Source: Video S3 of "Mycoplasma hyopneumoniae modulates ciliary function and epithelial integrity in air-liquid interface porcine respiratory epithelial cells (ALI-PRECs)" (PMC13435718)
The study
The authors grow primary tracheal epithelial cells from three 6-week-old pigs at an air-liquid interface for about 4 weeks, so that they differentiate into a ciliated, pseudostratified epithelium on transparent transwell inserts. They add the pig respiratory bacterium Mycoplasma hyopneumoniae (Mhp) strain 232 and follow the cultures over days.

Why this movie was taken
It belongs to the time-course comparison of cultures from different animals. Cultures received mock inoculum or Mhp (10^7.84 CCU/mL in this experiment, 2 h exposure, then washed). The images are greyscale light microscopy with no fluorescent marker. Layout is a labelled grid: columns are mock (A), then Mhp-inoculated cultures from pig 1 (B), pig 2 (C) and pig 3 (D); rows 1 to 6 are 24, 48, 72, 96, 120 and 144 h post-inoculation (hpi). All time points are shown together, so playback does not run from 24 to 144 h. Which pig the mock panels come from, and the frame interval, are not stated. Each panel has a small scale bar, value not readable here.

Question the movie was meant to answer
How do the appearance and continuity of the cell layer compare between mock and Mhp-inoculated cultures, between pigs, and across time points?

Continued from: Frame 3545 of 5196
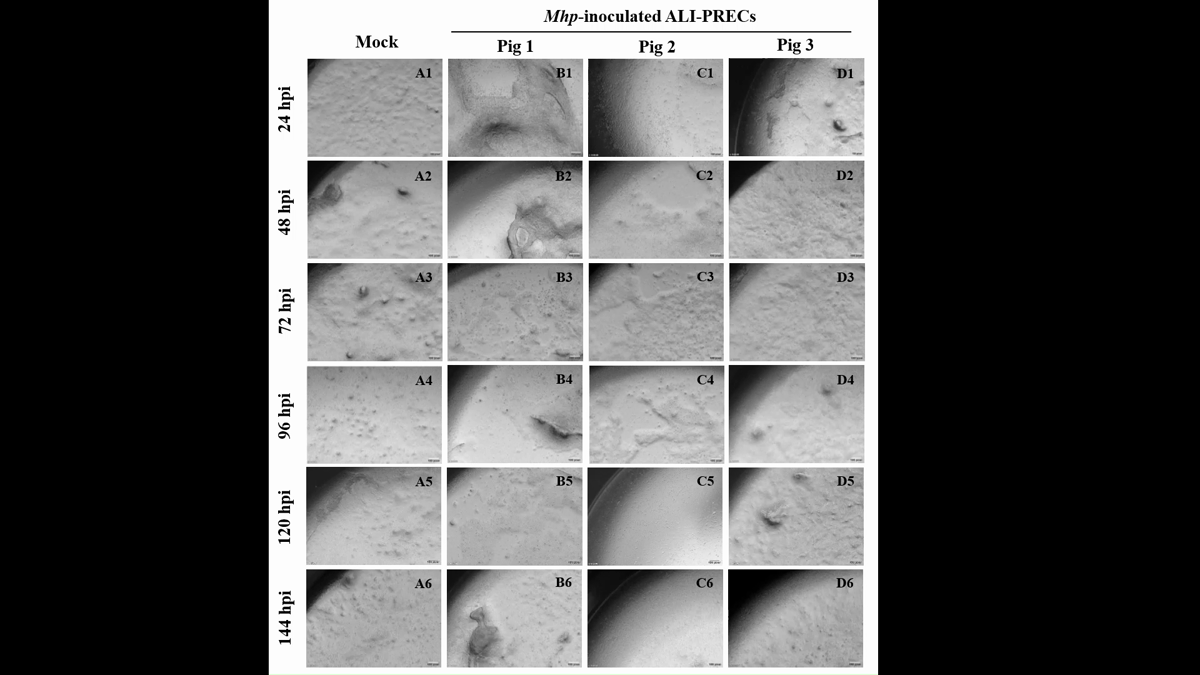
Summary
The cultured tracheal epithelium depends on two attachments: junctions joining its cells, and basal anchorage to the insert. Mhp attaches to cilia in other work and causes ciliary stasis, cilium loss and cell death (PMC7733983); neither bacteria nor ciliary beating can be resolved here. Playback surveys separate fields row by row and then returns each row to its opening field, so no cell is seen detaching.

Mock cells stay continuous wherever viewed, despite clumps, dark spots and rim irregularities. Pig 1 cells are folded around a clear opening by 24 hpi, with broad, nearly featureless ground elsewhere. At 48 hpi looped, ridged tissue lies near almost bare ground; at 72 hpi creased tissue accompanies a patchy layer; at 96 hpi thick-bordered plates lie beside thin granular patches, and patchy layers with smooth gaps persist at 120 and 144 hpi. Pig 2 cells show local gaps and a ridge at 24 hpi, scalloped gaps at 48–72 hpi and branching strands at 96 hpi. At 120 hpi the pig 2 survey finds a dense, rounded mass with a short tail on nearly featureless ground, probably the sheet rolled up after detaching. Its 144 hpi field instead has faint texture, clumps and a ragged patch. Pig 3 cells remain largely continuous, but by 144 hpi their interior is coarsely pitted with many dark round bodies. Junctions probably outlast basal anchorage, letting contractile tension gather lifted tissue.

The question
The movie answers partly. Continuity separates the cultures better than debris does: mock sheets stay unbroken, pig 1 is disrupted earliest, pig 2 is disrupted later and most completely at 120 hpi, and pig 3 largely resembles mock until a texture change at 144 hpi. Frame 1 samples every row; surveys support the comparison at 24 hpi (frames 298, 409 and 561), 48 hpi (1273 and 1609), 72 hpi (2105 and 2545), 96 hpi (3009 and 3457), 120 hpi (4114 and 4420) and 144 hpi (4861 and 4942). Repeated opening fields, as in frames 841, 1649, 2561 and 3545, add no independent evidence. Video S1 of the same paper points the same way at 72 hpi: mock layers in two media are continuous, while inoculated ones carry ridges and islands.

A steady time course is not shown for pig 1, which is already severely disrupted at 24 hpi. Pig 2 looks progressive up to 120 hpi, and a matching looped line at 48 and 96 hpi suggests one insert was followed, but 144 hpi looks less bare than 120 hpi. Mock donor and replication are unstated, so infection effects cannot be fully separated from donor fragility or well variation.

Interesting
1. Pig 1 tissue lifts as connected folds and plates, and pig 2 tissue lies as a single mass at 120 hpi, suggesting that basal anchorage fails before cell-cell adhesion. Mhp can use host plasmin, and beads carrying its surface protein Mhp390 with plasmin damaged extracellular matrix in other work (PMC12182672), so matrix digestion is one possible cause. I am moderately confident, though washing or handling could peel a weakened sheet. Staining laminin, integrin α6β4, E-cadherin and ZO-1 before and after lifting, with mock controls washed identically, would test this.

2. Thin, sharp-edged granular patches remain in pig 1 at 96 hpi and still at 120 hpi. They may be basal cells left behind, or cells spreading back; confidence is low to moderate. Keratin 5 and p63 staining would identify basal cells, while EdU labelling and repeated imaging of marked patches would detect regrowth.

3. Pig 3 keeps its sheet despite the same inoculum, while pig 2 has rolled up by 120 hpi. Donors may differ in bacterial binding, inflammatory response or anchorage strength; confidence in a true donor effect is low to moderate. The pitted pig 3 layer at 144 hpi could be late injury or uneven growth. Donor-matched mock and infected replicate inserts, followed by nuclear staining, barrier resistance and bacterial counts, would test it.

